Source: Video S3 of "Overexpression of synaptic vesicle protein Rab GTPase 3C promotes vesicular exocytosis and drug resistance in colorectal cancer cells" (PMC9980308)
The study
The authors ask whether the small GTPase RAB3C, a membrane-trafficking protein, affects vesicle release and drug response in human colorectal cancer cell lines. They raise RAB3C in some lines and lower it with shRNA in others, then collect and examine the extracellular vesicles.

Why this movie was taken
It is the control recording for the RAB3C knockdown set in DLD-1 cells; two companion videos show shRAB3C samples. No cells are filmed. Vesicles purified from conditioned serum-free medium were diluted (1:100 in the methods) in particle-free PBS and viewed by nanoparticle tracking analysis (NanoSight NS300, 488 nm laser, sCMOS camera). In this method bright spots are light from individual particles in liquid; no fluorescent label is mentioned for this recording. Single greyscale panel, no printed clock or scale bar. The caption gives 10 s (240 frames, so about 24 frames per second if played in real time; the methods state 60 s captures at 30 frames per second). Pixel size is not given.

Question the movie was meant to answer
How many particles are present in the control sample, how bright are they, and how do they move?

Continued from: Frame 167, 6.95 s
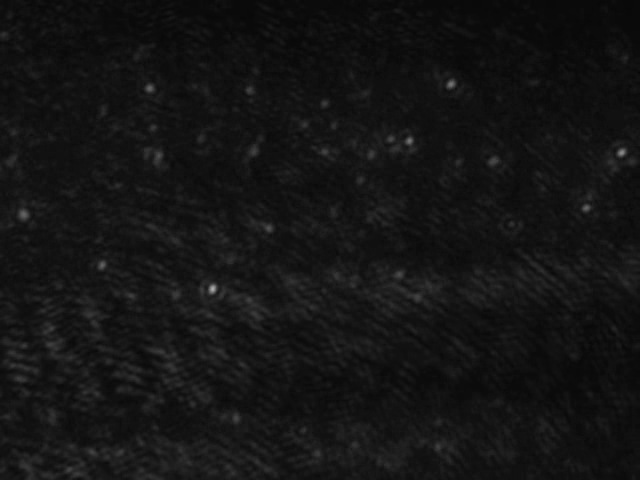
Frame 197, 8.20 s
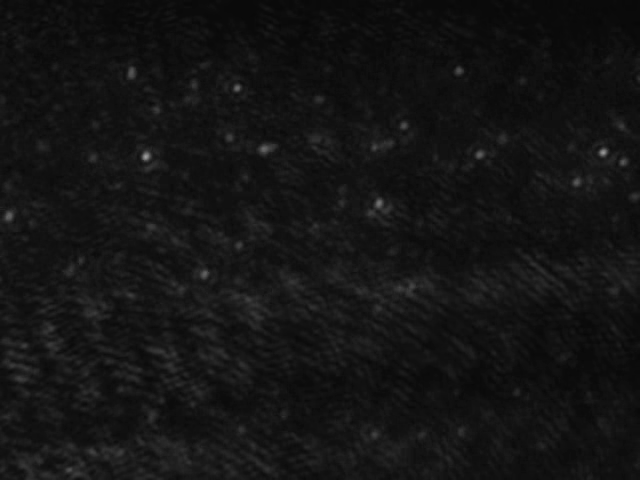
The vesicles keep diffusing, with at most a weak shared drift on top. Most particles I can follow end farther left, several of them also higher, while the haze stays fixed; the upper far-side one instead goes right and up. The shared part is only about twice its uncertainty and much smaller than each particle's random travel, so residual flow or convection is possible but not firmly shown.

On the near side, a faint smear resolves into a distinct particle, dims, then becomes the brightest in view with little net travel, so focus alone seems insufficient; a turning aggregate or uneven light could add to it. A mid-field particle flashes bright for a frame or two several times with little net movement and nearly disappears between, which also fits a turning body. Another mid-field particle emerges and brightens while its left neighbour appears and fades, fitting separate bodies crossing the detection limit. The hollow far-side ring is lost, as expected if that vesicle moved farther from focus, and a ringed lower particle appears and fades. This turnover still doesn't show altered concentration.

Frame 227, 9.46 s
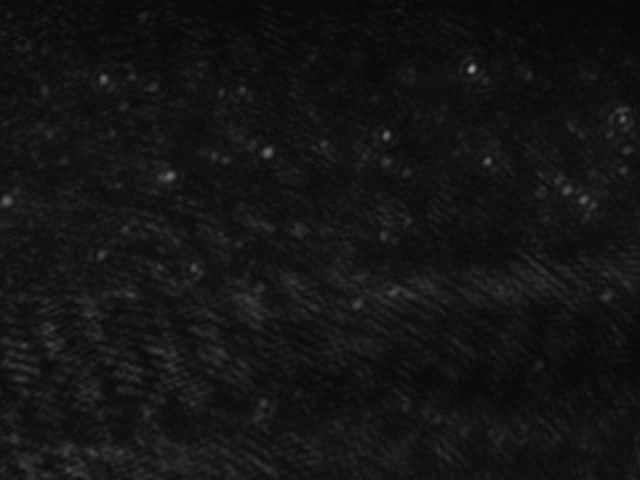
The vesicles continue mostly separate diffusion, and last note's weak left-and-up shift does not persist. One upper near-side particle still goes left, but the far-edge bright one sinks and moves left, the near-side bright one goes left, then right and down, and the mid-far one climbs, then sinks to nearly its starting height. Such reversals fit Brownian steps, with any residual flow weak or changing.

The flickering far-side body, now faint beside a steadier upper neighbour, flares to the brightest in view, fades within a fifth of a second and flares again, while the neighbour dims and later brightens on its own. The body stays almost in place and its image points in different directions, as a tumbling clump's would. Late on, a mid-field particle shines with a ring for four frames, then vanishes within one frame interval, far too fast for diffusion out of focus; a turning aggregate or local speckle fits better.

The low near-side particle brightens, disappears, returns with a ring and ends faint, probably through uneven light, turning and some movement in depth. The far-edge particle dims into a short row of spots; their identities blur there, so this is not evidence of aggregation. Others emerge or fade, still without evidence of altered concentration.

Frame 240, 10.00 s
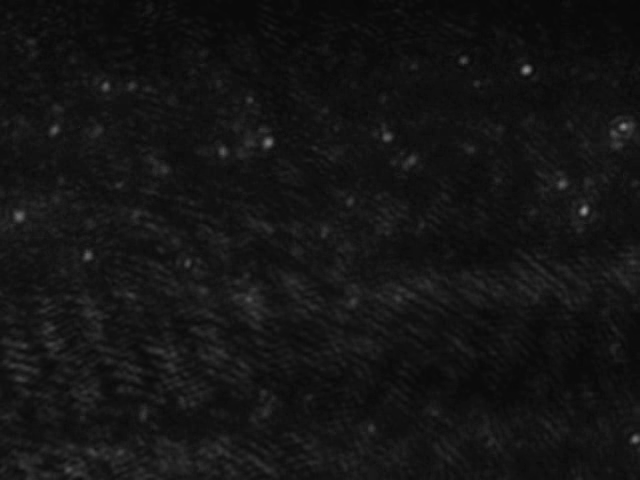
The vesicles end the recording still diffusing separately: the near-edge particle goes right and down, the upper far-side one left and up, and the far-edge ringed one sinks, so no shared flow dominates.

The short row on the far side resolves into two main particles, the lower sinking and gaining a ring. This supports separate vesicles overlapping, rather than one rigid aggregate.

A mid-field particle fades, becomes the brightest in view and drops again within about 0.3 s, almost in place. The ringed mid-field particle that had just vanished returns in the same place, brightens twice and is lost again for a frame each time or nearly so, and the far-side body goes on flaring and fading beside its neighbour. Repeated flashes at one place show that these bodies had stayed in the suspension all along. Tumbling aggregates are the likelier cause, though local laser speckle is not excluded.

Roughly twenty particles are visible now, including a newcomer at the lower far edge, against about thirteen at the start by the same contrast measure. With so few particles, chance movement into the lit volume could produce that rise, so it need not mean more vesicles. This control therefore gives a sparse, mixed-brightness baseline, but a RAB3C effect requires tracks from many frames and the knockdown samples.

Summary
DLD-1 cells probably shed most of these particles as vesicles, either by fusing multivesicular endosomes with the plasma membrane or by budding from the surface. Once purified, the vesicles have no motor: water molecules buffet them, and smaller ones diffuse faster. At 0.00 s about ten stood out, one far brighter than the rest. Particles wandered on separate, reversing paths throughout. Shared drift was weak: a leftward shift was clear only at 2.8–3.1 s, and later upward or leftward shifts barely exceeded chance. The brightest body lost most of its light between about 2.7 and 3.4 s and stayed dim to beyond 4 s, probably by leaving the best-lit depth. A far-side body instead flared and faded frame by frame throughout, almost in place, as a tumbling clump would. Separately, the whole field brightened about 1.7-fold from 2.64 to 3.18 s, with briefer rises at 1.84–1.88 and 4.10 s; the fixed haze brightened too, so laser light or exposure changed and not the vesicles. Close pairs merged and separated without demonstrated fusion. By 10.00 s roughly twenty were visible, a rise that chance turnover could produce.

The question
The movie answers this partly. The control sample is sparse: by one contrast measure about thirteen particles stand out early and about twenty late, plus faint spots near the haze. Without pixel size, sampled volume or exact dilution, these counts give no concentration. The same measure gives fewer in the companion knockdown videos (about four to nine and one to five), but their haze is dimmer, so laser or camera settings may differ and this does not establish a RAB3C effect. Brightness is mixed and unstable: one particle dominates at 0.00 s and another at 1.92 s, and the field-wide brightening at 2.64–3.18 s inflates every spot, so one frame cannot rank particle size. Motion is answered best: separate Brownian wandering, with individual steps far larger than any shared drift. Calibrated tracks are needed for size.

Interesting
First, the far-side body flickers several-fold from frame to frame throughout, its elongated image points in changing directions, and it diffuses roughly three to six times more slowly than a typical particle. It is probably a large, irregular vesicle clump or protein aggregate tumbling in water. Confidence is moderate: steady neighbours and steady haze argue against laser speckle without excluding it, and some other flickering particles diffuse at ordinary speed. Round beads in the same chamber, faster imaging and cryo-electron microscopy would separate these.

Second, one bright body appeared beside a faint companion repeatedly from about 1.8 to 4.1 s, at changing spacing. A loose tether, such as a protein or nucleic-acid strand, could hold them, but confidence is low because the companion's identity was often lost. Pair-separation statistics against chance, then protease or nuclease treatment, would test it.

Third, a few bright bodies coexist with many faint ones, and brighter ones diffuse slightly more slowly on average, though the link is weak. DLD-1 cells may release both small vesicles and large surface-derived ones, or aggregates may be mixed in. Confidence is moderate for mixed sizes, low for origin. Detergent lysis, membrane dye, tetraspanin labelling and a cell-free medium control would test this.

